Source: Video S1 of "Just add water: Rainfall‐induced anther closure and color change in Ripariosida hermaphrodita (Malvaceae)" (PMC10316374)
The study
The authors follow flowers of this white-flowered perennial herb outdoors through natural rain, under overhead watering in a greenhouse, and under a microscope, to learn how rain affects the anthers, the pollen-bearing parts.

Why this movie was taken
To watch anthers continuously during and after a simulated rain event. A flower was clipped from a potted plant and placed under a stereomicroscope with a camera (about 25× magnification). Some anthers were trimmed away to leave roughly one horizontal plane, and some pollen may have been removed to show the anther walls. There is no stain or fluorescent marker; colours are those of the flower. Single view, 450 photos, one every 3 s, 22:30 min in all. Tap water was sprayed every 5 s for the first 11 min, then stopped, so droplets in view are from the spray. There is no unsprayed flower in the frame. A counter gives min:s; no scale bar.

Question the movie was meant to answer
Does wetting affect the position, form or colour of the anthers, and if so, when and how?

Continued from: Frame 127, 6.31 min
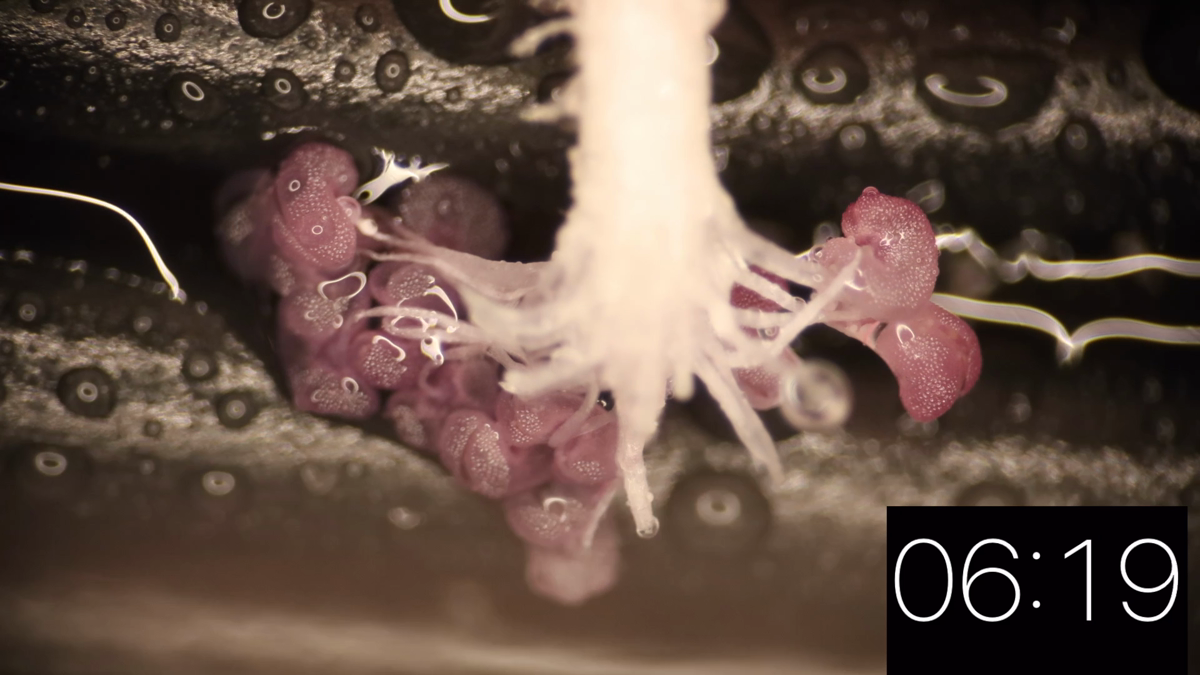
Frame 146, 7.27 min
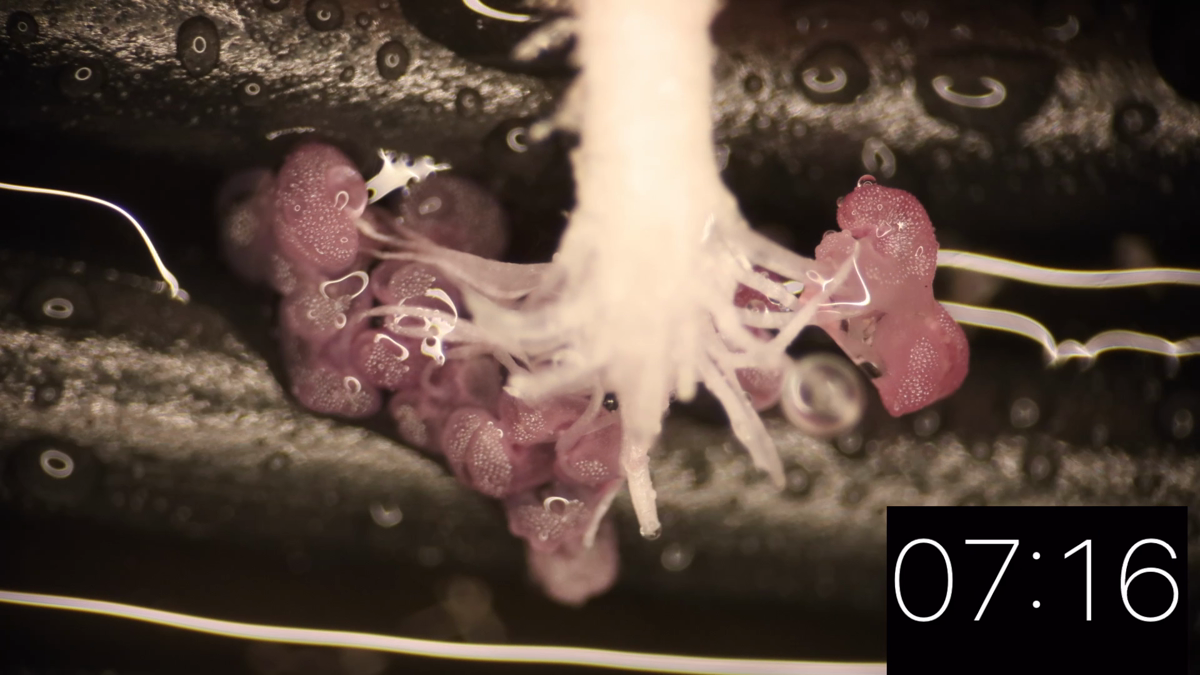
Closure now holds in nearly all the visible anthers, and the main movement is a passive gathering of the two anthers across the column. A water film spreads over their junction and filaments, most clearly between 6:37 and 6:49. The lower anther then shifts toward the column, its tip moving farther inward by 7:16. This stepwise approach, with a smooth waist replacing the notch between the two, fits capillary pull on flexible filaments better than new wall bending. Stippling fades beside the junction, probably because the film submerges the bulging epidermal cells rather than because they shrink. The pair is still deepening in colour, whereas the earlier-closed anthers stay paler.

The gap beside the lower anther's filament enlarges, with pale fragments in it by 7:16. These could be bubbles, pollen or exposed inner wall, so they do not establish reopening.

The uppermost anther gains an oval outline because a clear drop grows in the notch between its lobes, beside the filament. The lobes themselves keep their shape and stipples, so this is held water and not further swelling. Its neighbours barely change in form, extending their plateau under continued spray.

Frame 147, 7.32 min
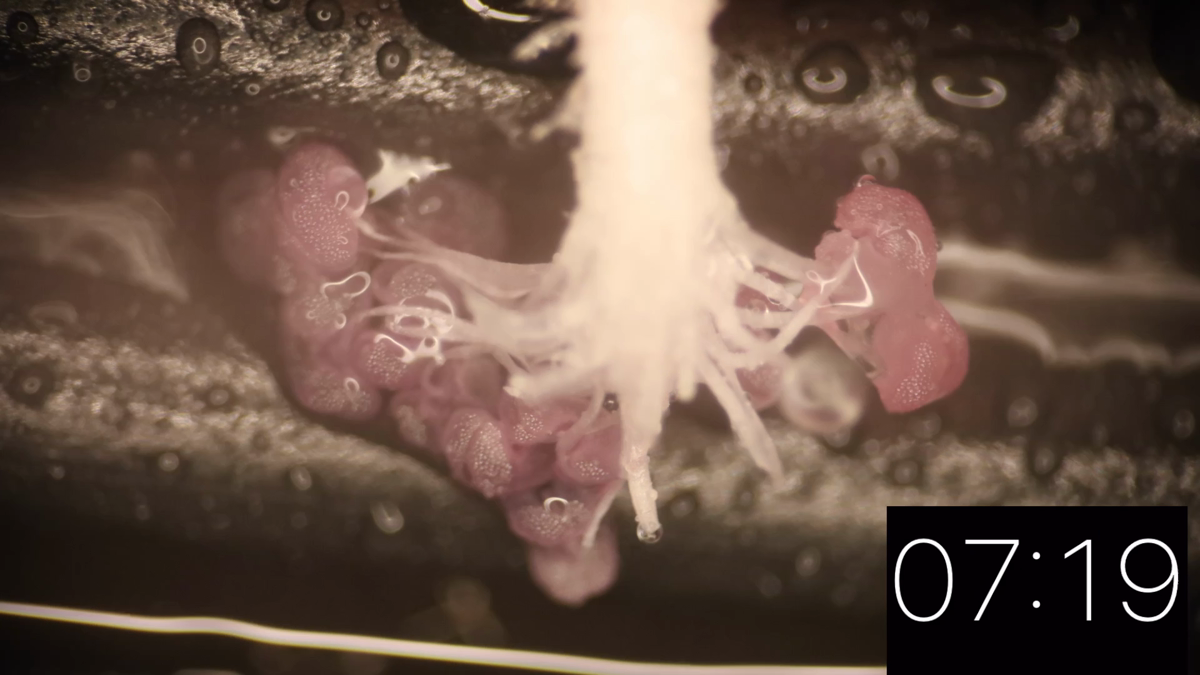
The anthers keep their closed, swollen form over these three seconds, so the plateau continues as a fresh spray pulse apparently passes. Their apparent paling is not a pigment change: a mist veil lightens the background as well. The uppermost anther keeps most of its stippling and its curled lobe, with the clinging drop still filling the notch beside it, so its outline gives no sign of new wall movement.

Across the column, the joined pair stays together, with the lower anther's tip shifting only slightly. The dark gap beside its filament and the pale fragments in it are much less distinct. Because everything in that part of the flower loses contrast in the same frame, the haze probably veils the gap, and nothing here shows that the wall has closed over it or identifies the fragments.

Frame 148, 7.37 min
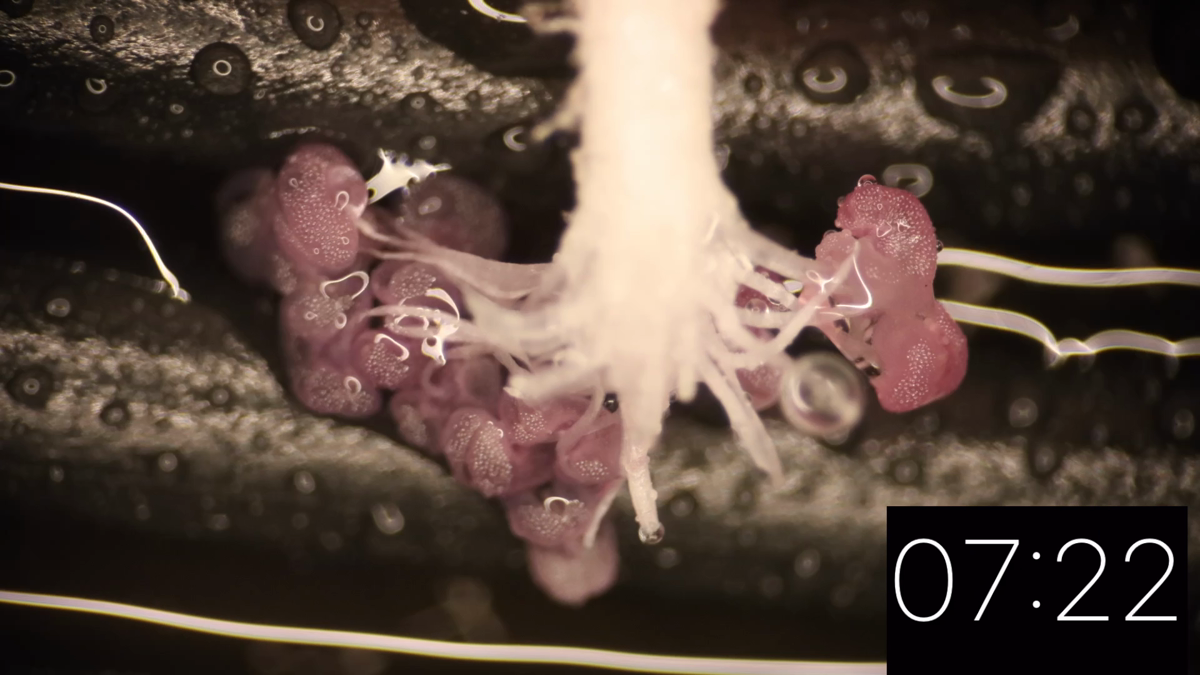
The anthers hold their closed, swollen state as the mist clears, with no further wall movement detectable in these three seconds. Their deeper magenta returns together with the dark background, which confirms that the brief paling was haze in front of the flower and not a change in anthocyanin or cell water content.

The uppermost anther keeps the same outline and the same field of fine stipples, and similar stippling can be made out on the blurred anther behind it. That constancy through a spray pulse fits small relief on hydrated epidermal cells, probably their bulging outer walls, better than freshly landed droplets.

Across the column, the pair stays joined, and the dark gap and its fragments beside the lower anther's filament are distinct again, so the gap persisted behind the haze. Whether it is a space beneath the film or a small unclosed part of the wall remains unresolved.

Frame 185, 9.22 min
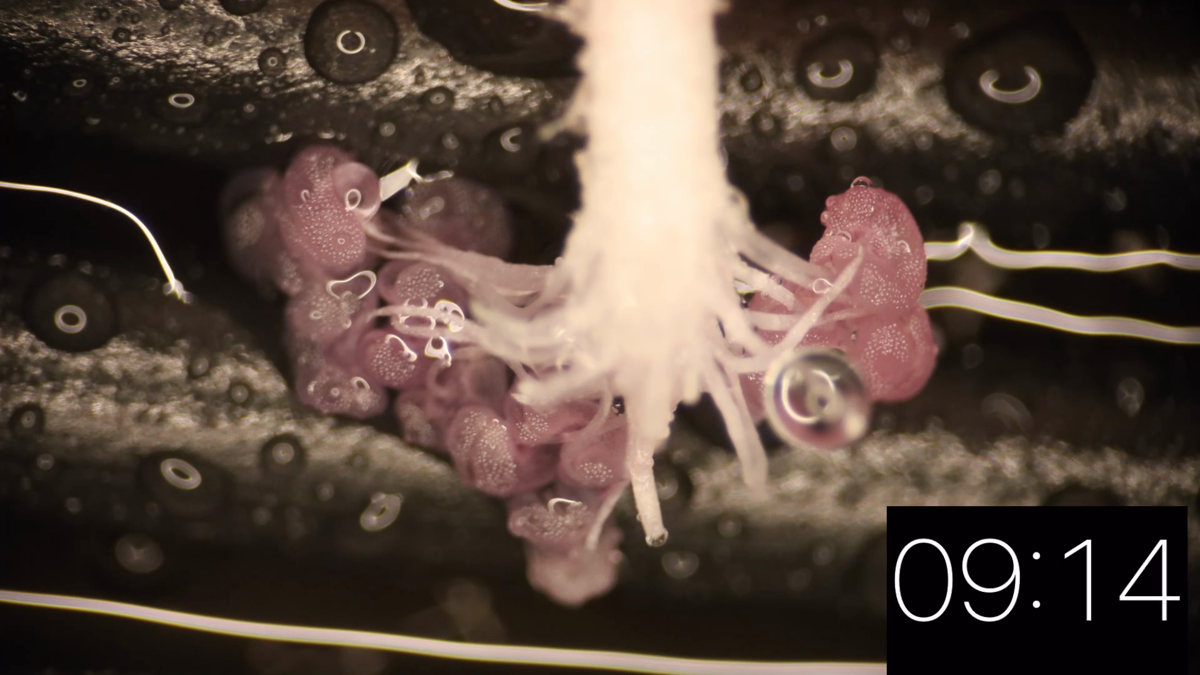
The anthers stay closed and swollen almost two minutes further into the spray, while the joined pair across the column is drawn inward in one step. Up to 7:59 a smooth film still bridges their filaments and the junction. Within the next three seconds, by 8:02, that film breaks and re-forms: the pair snaps nearer the column, a free filament crosses in front of it, and the lower anther becomes bridged to another plump anther near the column. They then barely move through 9:14, even as the drop beneath them enlarges. A single jump followed by a hold fits a capillary rearrangement pulling on flexible filaments, not gradual wall bending.

The groove between the two anthers returns and stippling reappears around it, supporting the view that the film had hidden epidermal relief rather than that cells had shrunk. The fragment-lined gap goes from view in the same step, so it was more probably a space under the film than a reopened wall, although the shifted anther or drop may conceal it.

On the other side, the anthers keep their form but continue to pale, and the lower anther of the pair now starts to pale too. The unchanged column argues against lighting. In Arabidopsis, epidermis and endothecium undergo programmed cell death around opening (PMC12107150); if that holds here, leaky wetted cells could lose pigment.

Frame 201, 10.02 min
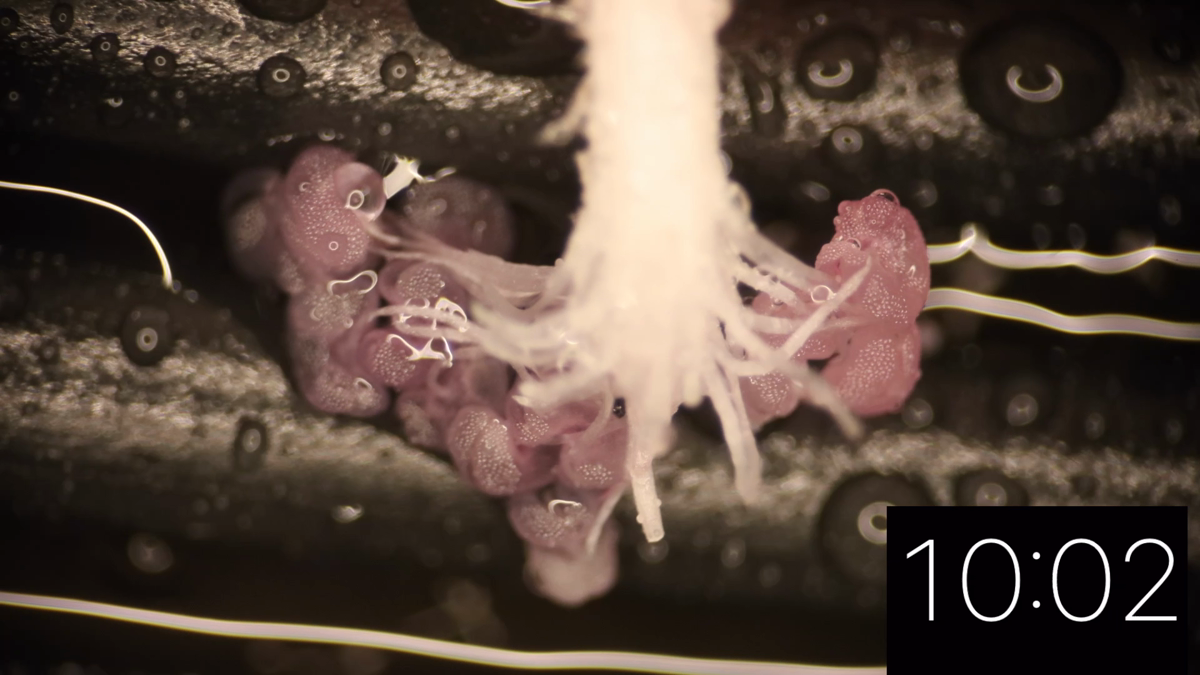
The closed anthers keep their swollen form even when a large drop leaves them, so closure does not depend on that drop holding the walls together. Across the column, the drop under the joined pair enlarges slightly through 9:53 while the anthers barely move. By 10:02 it has gone, probably falling under its own weight or merging with a spray pulse.

The pair then tilts in one step, the upper anther shifting outward and the lower one toward the column, as expected if weight and capillary pull on flexible filaments were suddenly released. The lower anther's newly exposed edge is rounded and stippled, with no obvious pale face or pollen. This strengthens the case that it is closed, not merely covered, although its far side stays hidden. The dark space now beside it separates it from another plump anther near the column, so it is not evidence of reopening.

On the other side, the anthers hold their form under continued spray.

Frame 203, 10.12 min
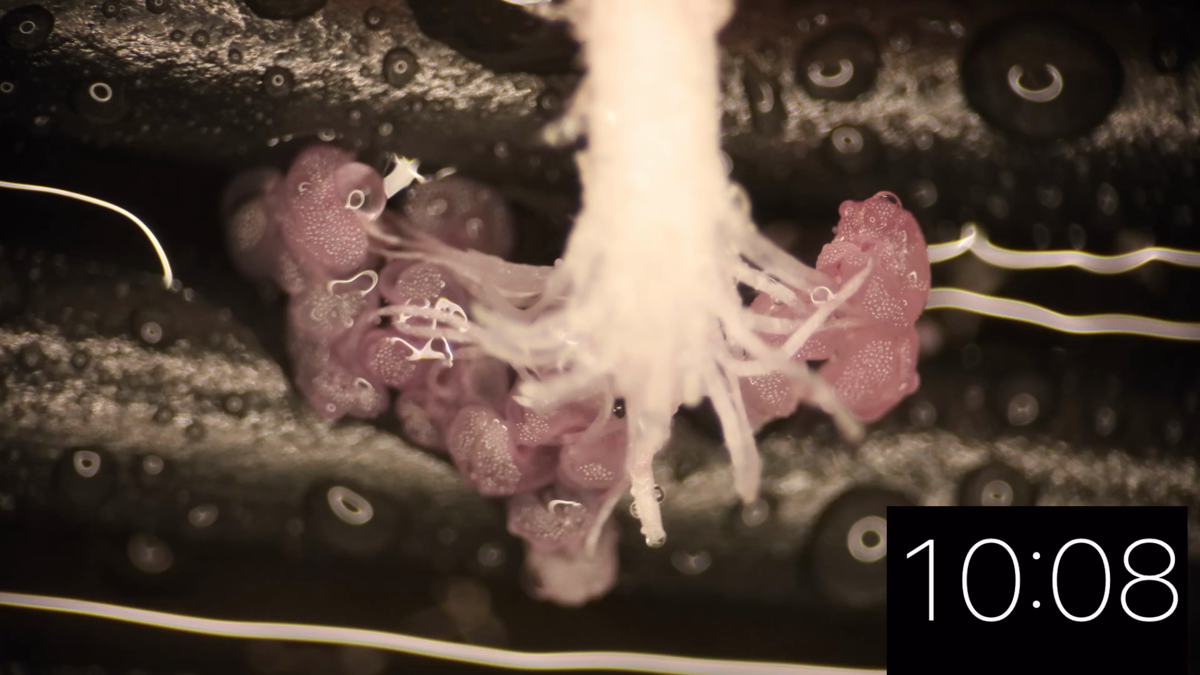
The anthers stay closed and swollen through another spray pulse, so the plateau holds: fresh water reaches them but no longer bends their walls. The flower pales behind a passing mist at 10:05 and regains its colour by 10:08, so pigment and cell water content need not have changed.

New water clearly landed. A small bead now sits on the lower edge of the outermost closed anther on the better-wetted side, others cling to the tip of a hanging stalk, and the lower anther across the column carries one at its margin. None of these anthers visibly swells or opens, probably because their wall cells are already near full hydration.

On the uppermost anther, a separate droplet disappears while the fine stipples around it remain, which again favours hydrated epidermal relief over spray droplets. The pair across the column keeps its tilted position apart from a very slight sag, probably from added water weight, so its earlier jump has settled.

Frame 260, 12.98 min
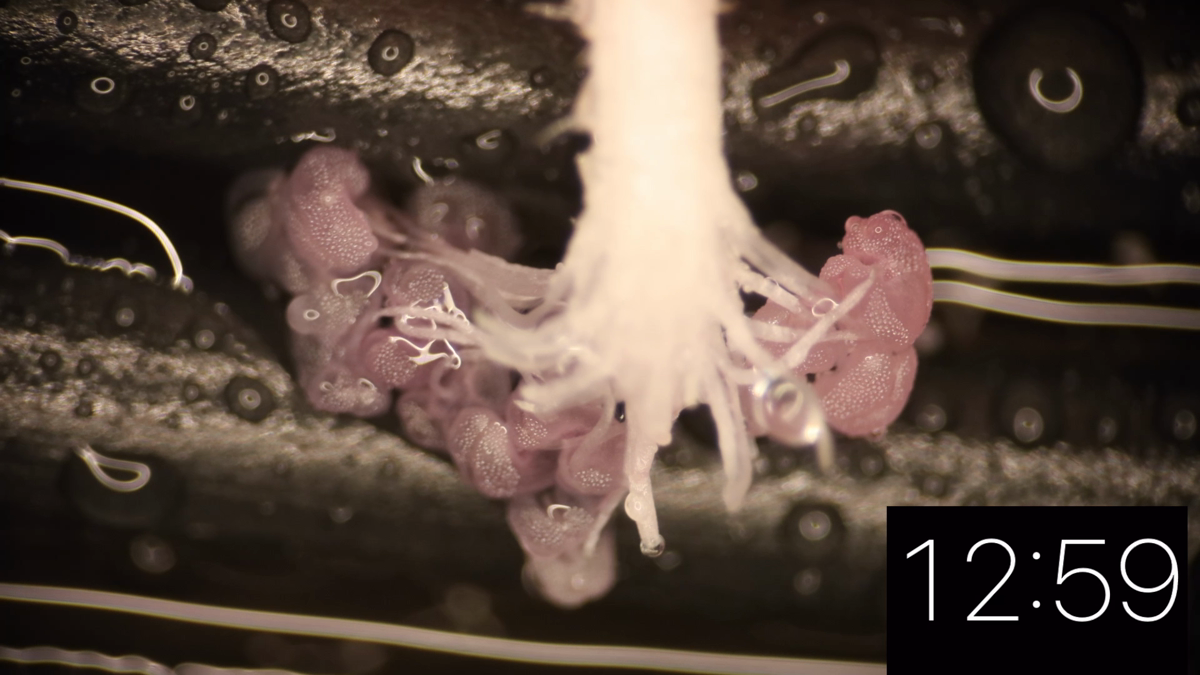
The anthers remain closed and swollen for almost two minutes after the spray ends, so closure does not need continued wetting over this period. The spray's end shows in the surrounding droplets, which are last replaced at about 11:10. Reopening would require the wall to lose water again. That loss is probably delayed because surface films and trapped water must evaporate first, keeping the drying-driven bend relaxed.

Colour does change while form does not: the pair across the column pales clearly, its red-to-green ratio falling by about a tenth, and the uppermost anther pales by about half as much, with the column and dark background steady. Pigment is probably being diluted or lost from wetted cells, though the movie cannot show where it goes.

The uppermost anther loses its large clinging drop at about 10:59, which re-exposes the notch between its lobes, yet keeps its folded lobe and stipples. Across the column, the lower anther's stippled field becomes broader and clearer, probably as its film thins over bulging epidermal cells, and no obvious pale face emerges.

That joined pair sags slightly and gradually, while a drop enlarges on a nearby filament by 11:08 and then persists. Water weight or film drainage could explain the sag; wall bending is not evident.

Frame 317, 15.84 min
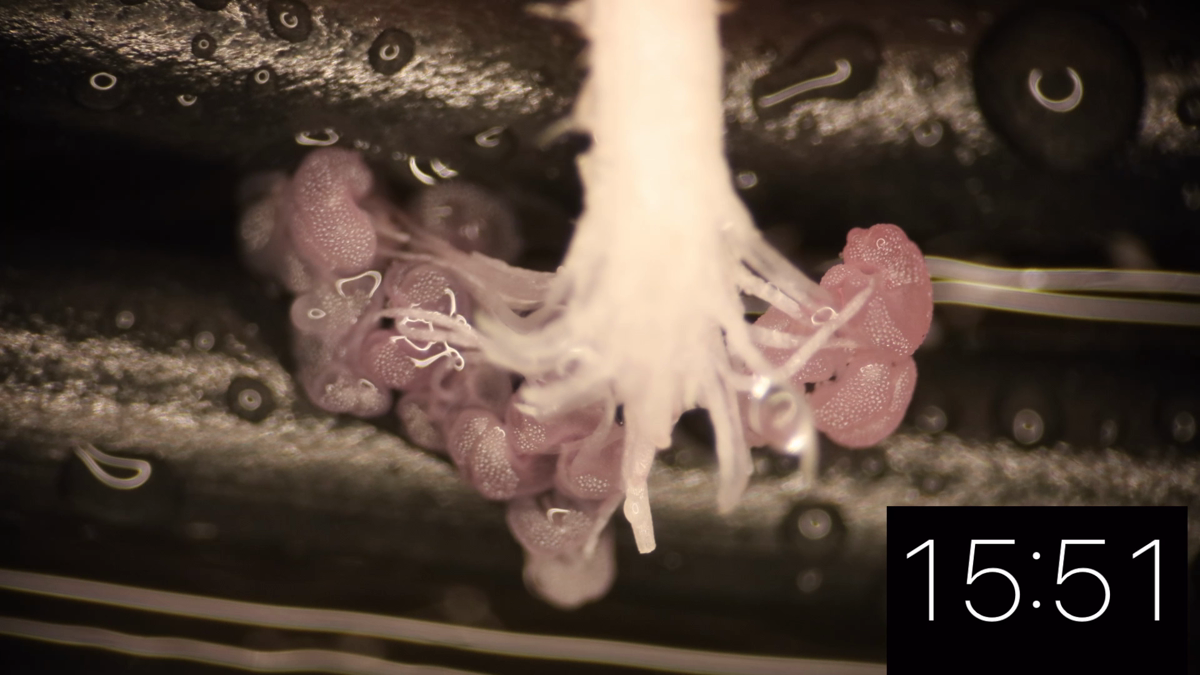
The anthers stay closed and swollen almost five minutes after the spray ended, so drying has reached the surface water but not visibly the mechanism that opens the wall. The bead under the lower anther across the column is almost gone by 13:56, the one on the tip of a hanging stalk shrinks more slowly and is gone only by 15:51, and small beads around the flower shrink or vanish. On that anther the stippled field spreads and sharpens by 15:51 while its outline stays plump, as expected if a thinning film uncovers bulging epidermal cells that still hold their water. Until those cells dry, the outward bend of the wall probably cannot return. Paling has slowed almost to a halt, which suggests that the colour loss depended on heavy wetting.

The joined pair keeps sagging slowly as a unit, with no margin parting or pale face. Because the nearby drop does not obviously grow, added water weight now explains this less well; draining films that relax their capillary pull on the filaments are more likely, though filament softening is possible. The uppermost anther keeps its folded lobe.

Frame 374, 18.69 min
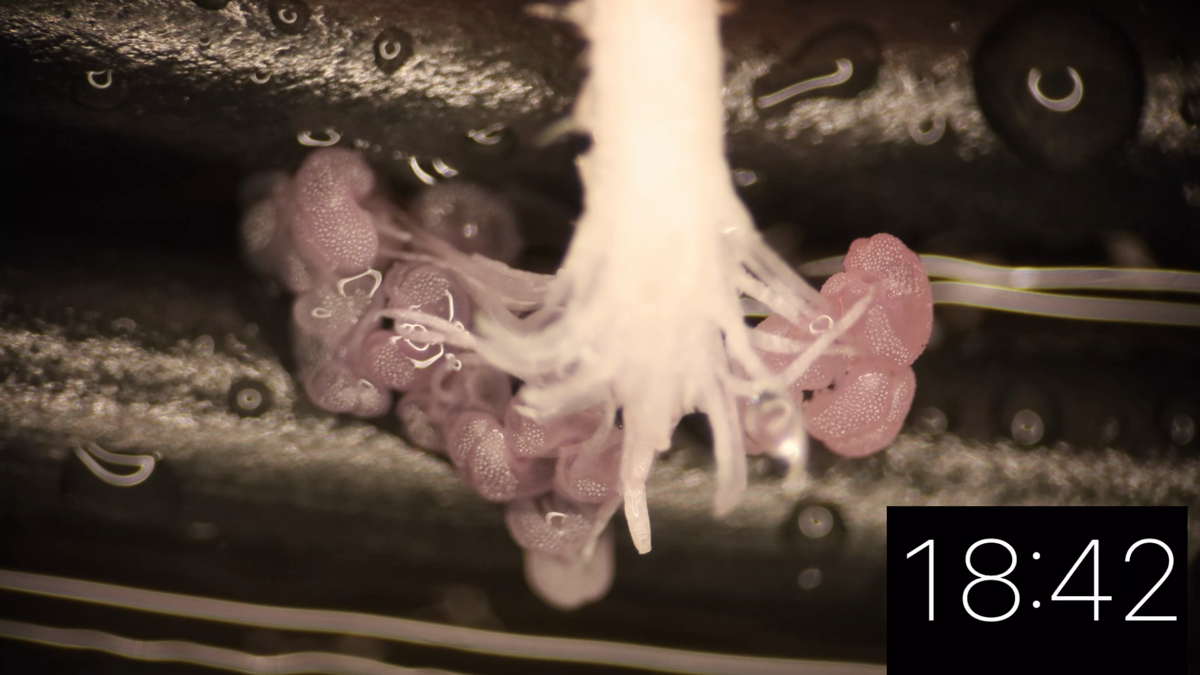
The anthers stay closed and swollen more than seven minutes after the spray ended, so any reversal must be much slower than closure, which took the best-wetted anthers about two minutes. Evaporation continues, as small beads around the flower shrink or vanish and the one on the upper anther across the column disappears, leaving stippled epidermis. Films still cling among the clustered anthers, probably keeping their walls wet. The uppermost anther keeps its folded lobe.

Across the column, the joined pair sags a little further, with the lower anther easing toward the column. The nearby drop does not grow, which again favours slow film drainage or filament relaxation over added weight. The anthers pale only slightly more.

On the lower anther's outer flank, a narrow curved ridge with its own band of stipples keeps the position and width it had when this interval began. That stability fits a fold or closed margin rather than progressive wall shrinkage, and no pale face or pollen appears along it, so it gives no sign of reopening.

